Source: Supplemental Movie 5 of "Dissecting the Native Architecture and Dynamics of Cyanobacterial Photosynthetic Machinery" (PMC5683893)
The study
The authors tag four photosynthetic complexes, one per strain, with eGFP in the rod-shaped cyanobacterium Synechococcus elongatus PCC 7942, and use microscopy to study where they sit in the thylakoid membranes and whether they move, with and without intense red light.

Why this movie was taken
It is the untreated comparison for photosystem I (PSI), filmed before any red laser treatment (633 nm, 1.5 min in the treated cells). eGFP is fused to the PSI subunit PsaE and should appear green; chlorophyll fluorescence, marking thylakoid membranes, should appear red, with overlap yellow to orange (colours inferred from the frames). It is a single merged-channel view of live cells by time-lapse confocal microscopy. Recording lasted 10 min and is played at 15 frames per second; the frame interval is not stated. No clock or scale bar is visible.

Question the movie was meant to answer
Without red light treatment, does the distribution of PSI within the cells change over minutes, and how does it compare with the chlorophyll signal?

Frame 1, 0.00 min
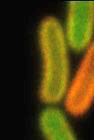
These are Synechococcus elongatus cells, whose photosynthetic membranes, the thylakoids, lie in layers beneath the cell envelope around a central cytoplasm that holds the DNA and carboxysomes. In those membranes, PSI takes electrons from plastocyanin or cytochrome c6 and uses light energy to pass them to ferredoxin. PsaE sits on PSI's cytoplasmic face near the ferredoxin docking site, so PsaE-eGFP should report where PSI is. Chlorophyll marks the thylakoids, although in cyanobacteria much room-temperature chlorophyll fluorescence comes from PSII, even though PSI holds most of the chlorophyll.

In earlier work, intense red light mobilised PSII in this species. This untreated recording asks whether PSI stays put without that stimulus.

At the start, the complete cell carries both signals in a continuous band along its flanks and around both poles, as expected for PSI in peripheral thylakoids, with a dimmer, relatively eGFP-richer interior. The cells differ: in two neighbours eGFP dominates the centre, while a third is chlorophyll-dominated. Tagged PSI content or chlorophyll content probably varies between cells; the central signal could be unassembled PsaE-eGFP, autofluorescence or out-of-focus membrane. One frame says nothing yet about mobility.

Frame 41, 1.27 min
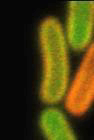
PSI holds its distribution over this first minute or so. In the complete cell, the PsaE-eGFP and chlorophyll band still follows both flanks and both poles, with no lasting gap, cluster or shift toward one end. Small eGFP-rich patches in its interior come and go between frames, so they are not evidence of PSI relocating. The complete cell, the lower eGFP-rich neighbour and the chlorophyll-dominated cell each become about 3% richer in eGFP relative to chlorophyll, small but several times the frame-to-frame flicker. In the complete cell chlorophyll falls about 2% and eGFP rises about 1%, so mild chlorophyll bleaching or a lower PSII fluorescence yield could be only part of it.

The cell-to-cell contrast also persists, as expected if it reflects pigment and protein content, which cells normally remodel over hours.

A stable pattern does not mean each complex is immobile: PSI trimers exchanging places within an evenly tagged membrane would look the same. Known crowding of thylakoids by photosystems probably restricts their diffusion, but testing that here would need bleaching of a local region and following its recovery.

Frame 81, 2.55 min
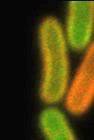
PSI keeps the same distribution for a second minute or so. In the complete cell, PsaE-eGFP and chlorophyll still share the band along both flanks and around both poles, and neither signal opens a gap, gathers into a cluster or spreads into the interior. Its balance of the two signals moves by less than 1%, with chlorophyll level, which weakens the case for steady chlorophyll bleaching under imaging light.

The chlorophyll-dominated cell's visible pole draws back by roughly 1% of the complete cell's length, while its flank does not move sideways measurably. The upper neighbour's pole draws back slightly too, and the complete cell stays put. These cells probably slid along their axes or tilted passively; this is not membrane or PSI movement within them. The chlorophyll-dominated cell remains chlorophyll-rich beside its eGFP-rich neighbours.

Thylakoid layout and PSI content thus look steady at this resolution, though exchange of individual PSI complexes would remain invisible.

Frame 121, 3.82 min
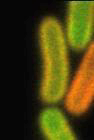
PSI stays where it was for a further minute or so. In the complete cell, PsaE-eGFP and chlorophyll still run together along both flanks and around both poles, and the interior stays dimmer, with no lasting patch or gap. The chlorophyll-dominated cell keeps the same plan, with brighter flanks around a duller core, so it appears to differ from its neighbours mainly in the balance of the two signals, not in how its thylakoids are arranged.

Chlorophyll fluorescence falls in the complete cell by about 2% while its eGFP holds, a change several times larger than the flicker. The chlorophyll-dominated cell keeps its balance, and the lower neighbour brightens in both signals by 6 to 8%. Bleaching or a small change in PSII fluorescence yield could explain the first cell without any PSI moving, but cells under the same light do not change together, so slight changes in how each sits in the focal plane may also contribute.

State transitions, which rebalance light energy between the photosystems, can occur within minutes in cyanobacteria. In this species the accompanying PSII quenching was found to be homogeneous throughout the cell (PMC8154081), so a steady PSI pattern does not exclude them.

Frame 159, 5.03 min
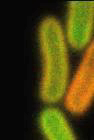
PSI keeps its place in the peripheral thylakoids as the recording passes five minutes, more than three times the length of the red-light treatment used on other cells. PsaE-eGFP still accompanies chlorophyll along both flanks and around both poles of the complete cell. The specks near one pole and the speckling inside the chlorophyll-dominated cell belong to a brief graininess that affects all the cells in the latest frames, so they are not PSI clusters.

The balance of the two signals is changing slowly, by more than the flicker, but for different reasons in different cells. In the complete cell chlorophyll falls almost 3%, mostly at the flanks, while eGFP stays level. In the chlorophyll-dominated cell eGFP rises 6 to 7% with chlorophyll almost steady, and the lower neighbour brightens in both signals. Bleaching alone would dim chlorophyll in every cell and as much in the core as at the flanks, so it does not explain this pattern. As each cell's flank-and-core plan is unchanged, the drift probably reflects changing detection, such as a slow focal shift, or fluorescence output rather than PSI moving between regions.

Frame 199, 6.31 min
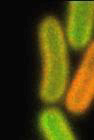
PSI still keeps mainly to the peripheral thylakoids, but the complete cell's core now begins to stand out less. Its chlorophyll core rises from about 76% to 79% of the flank brightness and its eGFP core from about 84% to 87%, because both cores brighten while the flanks hold. A rise shared by both signals is what out-of-focus thylakoid above or below the imaged plane would give; PSI leaving the membrane should raise eGFP alone.

The chlorophyll loss seen up to 5.03 min does not continue in the complete cell. Photobleaching should accumulate under repeated imaging, so this levelling argues against it as the main cause, though a small reversible change in PSII fluorescence yield remains possible. In the chlorophyll-dominated cell, chlorophyll holds while eGFP gains almost 4%.

The upper neighbour brightens slightly near its pole in both signals, and the lower neighbour's eGFP reaches a plateau; neither forms a lasting PSI cluster.

The complete cell keeps its length and outline, with no visible constriction. Growth and division in this species take hours, so they are unlikely to redistribute thylakoids noticeably within this recording.

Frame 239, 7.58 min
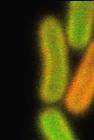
PSI keeps its peripheral plan past seven and a half minutes, while the complete cell's core continues to fill in slowly. The core now reaches about 80% of flank brightness in chlorophyll and 89% in eGFP, again rising in both signals together, so nothing marks PSI moving apart from the membranes. The finely serrated cell edges in the last frames of the interval affect all the cells at once, so they are probably scan jitter, not membrane ruffling.

The upper neighbour looks eGFP-rich in its core because chlorophyll drops more steeply there, to about 70% of the flanks, than eGFP, which is still brighter in the flanks. Its PSI signal is therefore peripheral too. The lower neighbour's core is almost as bright in eGFP as its flanks. PsaE is a small extrinsic subunit, and in this tagged strain under high growth light, part of the PSI-eGFP signal became cytosolic, probably as detached PsaE (PMC8190092); such protein could fill that core, with autofluorescence or out-of-focus membrane as alternatives.

The chlorophyll-dominated cell becomes about 4% richer in eGFP relative to chlorophyll, extending its earlier shift.

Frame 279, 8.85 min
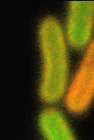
PSI still shows no cluster, gap or polar shift, but the complete cell's core fills in further, to about 84% of flank brightness in chlorophyll and 91% in eGFP. PsaE-eGFP and chlorophyll change together along the whole length of the cell, which favours a slow focal change over PSI leaving its membranes. The serrated edges seen at 7.58 min fade within the next few frames, which supports scan jitter over membrane movement.

The chlorophyll-dominated cell ends at least as bright as it began this interval. Its faintly eGFP-richer patch near the pole comes and goes, so it is not PSI gathering there. The upper neighbour stays relatively eGFP-rich in its core, varying only slightly.

Repeated imaging has therefore not visibly driven PSI apart from chlorophyll. That matters because the 633 nm treatment light is absorbed strongly by phycobilisomes, the main light-harvesting antennae in this species, whereas eGFP is usually excited with blue light, which they absorb poorly. Imaging therefore probably delivers a different, weaker stimulus, though its dose is not stated.

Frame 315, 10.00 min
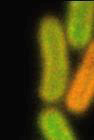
PSI ends the ten minutes with its peripheral plan still recognisable, and without red-light treatment no cluster, gap or polar shift has formed. In the complete cell, PsaE-eGFP and chlorophyll still share the flanks and poles, but the core fills in more than in any earlier interval. It ends at about 89% of flank brightness in chlorophyll and 94% in eGFP, against about 76% and 82% at the start. Both signals gain almost equally, so the likeliest cause is a slow focal shift toward thylakoid above or below the original plane, though a small inward spread of PSI is not excluded. The lower neighbour's eGFP declines by about 3% without a new cluster or gap, so this is not evidence of PSI relocating.

The two signals follow the same layout, but their ratio differs between cells to the end. *S. elongatus* carries several chromosome copies (PMC3480399), so incomplete replacement of native psaE is one possible reason, alongside differences in PSI or pigment content.

The baseline is therefore a PSI pattern that changes only together with chlorophyll over minutes, consistent with crowded membranes restricting movement. It does not measure diffusion, and only one cell is seen whole.

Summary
In *S. elongatus*, PSI sits in thylakoids layered beneath the cell envelope, where it passes light-energised electrons to ferredoxin. PsaE-eGFP reports PSI position, and chlorophyll marks the membranes. At 0.00 and 2.55 min, both signals followed the flanks and poles of the one complete cell around a dimmer, relatively eGFP-richer interior. No lasting cluster, gap or polar shift formed through 10.00 min, and brief eGFP-rich patches did not persist. The visible poles of the chlorophyll-dominated cell and the upper neighbour drew back slowly, by about 2 to 3% of the complete cell's length over the recording, probably through passive sliding or tilting.

Two slow changes ran beneath this stable plan. The complete cell's core rose, from about 5 min onward, from roughly 76% to 89% of flank brightness in chlorophyll and from 82% to 94% in eGFP. The eGFP-to-chlorophyll balance rose about 10% in the complete cell, mostly before 5 min, and almost 20% in the chlorophyll-dominated cell, but fell about 6% in the upper neighbour. The lower neighbour brightened by about a fifth in eGFP up to 5 to 6 min and then dimmed partly.

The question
Partly answered. Without red light, PSI shows no large-scale redistribution: the eGFP signal neither clusters nor leaves a flank or pole from 0.00 to 10.00 min. PSI broadly shares the chlorophyll layout, most clearly in the complete cell up to 2.55 min. The upper neighbour's eGFP is also brighter in its flanks, while the lower neighbour's fills the core almost evenly. The late filling of the complete cell's core occurs equally in both signals, as a focal shift would predict. This differs from the treated cells, in which the authors report PSI-eGFP moving toward the cytosol in contrast to chlorophyll. A subtle inward spread of PSI remains possible. The merged view gives no separately recorded intensities, only one cell is whole, and exchange of individual PSI complexes would be invisible.

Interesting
First, neighbouring cells keep very different eGFP-to-chlorophyll ratios, and the lower neighbour has an eGFP-filled core. Incomplete psaE replacement, variable pigment content or detached PsaE-eGFP could contribute; in this strain, high growth light gave partly cytosolic PSI-eGFP, probably from PsaE detachment (PMC8190092). I am confident of the difference but not its cause. Genotyping for complete segregation, native gels with in-gel eGFP detection and single-cell spectra would test these.

Second, the complete cell's periphery and core become less distinct. A focal shift is most likely, because chlorophyll and eGFP change by the same amount and poor axial resolution is known to place signal from thylakoids above and below the focal plane in the cell centre (PMC8154081). Bleaching cannot be the main cause of the changing balance, since chlorophyll stops falling after 5 min and eGFP rises in some cells. I am confident of the change and moderately sure of focus. Z-stacks, separate-channel radial profiles and dose controls would help, and local photobleaching would measure mobility.

Third, chlorophyll peaks slightly outside eGFP on both flanks of the complete cell. Fluorescence-lifetime imaging of this species found PSI enriched in the inner thylakoids and PSII toward the outer ones (PMC8154081), which would give this pattern. A simple channel misalignment would shift both flanks the same way, so it is unlikely, but different optical blur could mimic it. My confidence is moderate. Bead-calibrated super-resolution imaging or immunogold electron microscopy could tell.

